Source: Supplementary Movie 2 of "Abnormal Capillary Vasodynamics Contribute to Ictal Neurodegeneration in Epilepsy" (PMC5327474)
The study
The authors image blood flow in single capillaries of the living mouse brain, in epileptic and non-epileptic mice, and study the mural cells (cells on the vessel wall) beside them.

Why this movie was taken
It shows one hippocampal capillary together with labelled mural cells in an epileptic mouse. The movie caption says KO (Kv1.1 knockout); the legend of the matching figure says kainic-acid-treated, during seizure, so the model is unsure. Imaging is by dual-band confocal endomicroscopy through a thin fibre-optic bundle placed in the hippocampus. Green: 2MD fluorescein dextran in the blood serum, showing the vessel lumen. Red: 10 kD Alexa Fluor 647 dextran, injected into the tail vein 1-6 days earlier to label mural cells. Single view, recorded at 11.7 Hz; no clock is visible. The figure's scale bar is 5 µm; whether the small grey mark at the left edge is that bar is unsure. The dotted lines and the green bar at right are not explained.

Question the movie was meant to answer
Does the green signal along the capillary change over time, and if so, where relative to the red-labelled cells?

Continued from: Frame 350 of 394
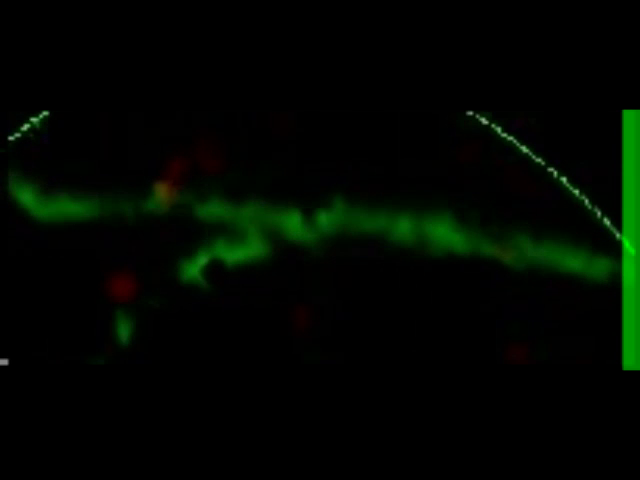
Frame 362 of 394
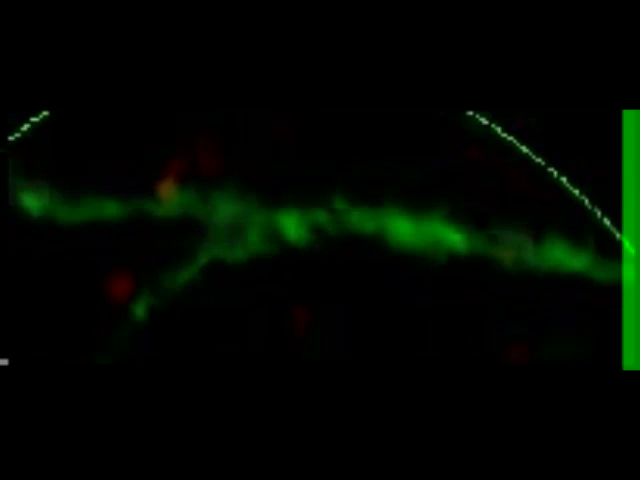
These frames repeat the images shown about 0.8 s earlier, so the vessel shows nothing new here. The plasma thread that seems to re-form past the labelled cell the arrow marked is the same reopening already described, seen a second time: a packet passes that cell toward the junction, the inner arm loses its tip, and beads then bridge to a thin thread. It cannot count as a second refilling, and it does not show that the branch recovers after each interruption.

For the same reason, the patchy junction pool and the column that becomes nearly continuous beside the wall-attached mural cell add no evidence about how often red cells crowd these places.

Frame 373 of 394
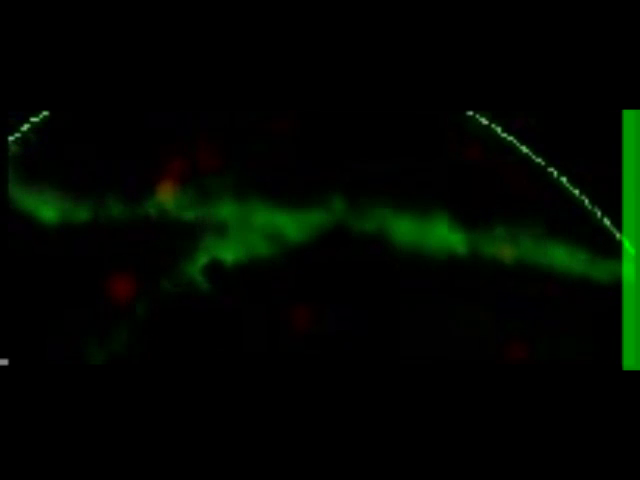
The repeated images continue to the end, so the apparent second loss of the branch's plasma thread is the same loss already described, not a cycle. Plasma past the labelled cell the arrow marked again breaks into beads and a faint strand while the inner arm and junction fill broadly. The faint spots do not add support for flow away from the junction, because the packets that can be followed travel toward it.

The last physiological state recorded is therefore a branch still weakly connected past that unchanged cell, a broad plasma pool at the junction, and a main lumen beside the wall-attached mural cell reduced to faint beads. Whether the branch stayed open or closed again is not shown.

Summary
The capillary is an endothelial tube that carries red cells and plasma. Fluorescein dextran reports the plasma, and labelled, probable mural cells sit beside the tube. The movie joins two stretches of recording, about 3 s and 9 s long, with an unknown time between them (cut at frame 96). Its last 24 images before black (frames 350 to 373) repeat frames 326 to 349. Times here allow for the movie's slowed playback, about 2.5 frames for each recorded image.

The main vessel stayed perfused. Plasma plugs moved from the brightly filled end, past the wall-attached cell and the junction, toward the fainter labelled spot. Gaps opened and closed within tenths of a second, most likely as red cells passed.

The slower change was in a side branch. For at least 6 s of the second stretch, plasma entered only its inner arm, as a blind stub, and the lumen at and beyond the arrowed cell was dark. The arm then nearly emptied (frames 280 to 295). From frame 298 plasma entered from the far end, passed the arrowed cell and reached the junction in about half a second (frame 313); the inner arm then brightened about fivefold. Later packets also travelled toward the junction. The branch therefore went from unfed to perfused, and it feeds the main vessel.

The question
Partly answered. The plasma signal does change over time, and its largest change is in the branch beside the arrowed labelled cell: in frame 198 plasma stops short of the cell on the junction side, in frame 304 it approaches from the far side, and in frame 338 it runs past almost continuously. Beside the wall-attached cell the signal also falls and rises, but reversibly. In the second stretch it tends to fall when the branch arm fills.

This fits a block near a mural cell, or upstream of it, that gave way. The arrowed cell did not measurably move or change shape, so the movie does not show that it relaxed; a dislodged blood cell or raised upstream pressure could do the same. Focus drift is unlikely to make a front that travels. Movie 1, from a Kv1.1 mutant, shows a dark capillary refilling as a front in about 1.3 s. Movie 3, from a wild-type mouse, shows a limb emptying and refilling too, so such an episode alone does not mark epilepsy. Seizure timing is not shown.

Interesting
1. The branch refilled from its far end, so its block may have lain at the arrowed cell or beyond the field (frames 298 to 313). Confidence is high in the direction, low in the site. Image the branch upstream with a labelled vessel wall, and measure its diameter at the cell before and during refilling.

2. Plasma beside the wall-attached cell fell as the branch arm filled, and rose as it drained (frames 201 to 208 and 309 to 318). Two inflows meeting at a junction may compete, so a block in one limb could raise flow in the other. Confidence is moderate in the opposite changes, low in the cause. Line scans of labelled red cells in all three limbs would test it.

3. Reopening took about half a second, whereas light-driven pericyte contraction in other work has a phase of a few seconds and a slower one over tens of seconds (PMC7201096). Blood pressure pushing a stalled cell or a weakened narrowing may therefore set the speed. Confidence is low. Record mural-cell calcium and lumen diameter together through a release.

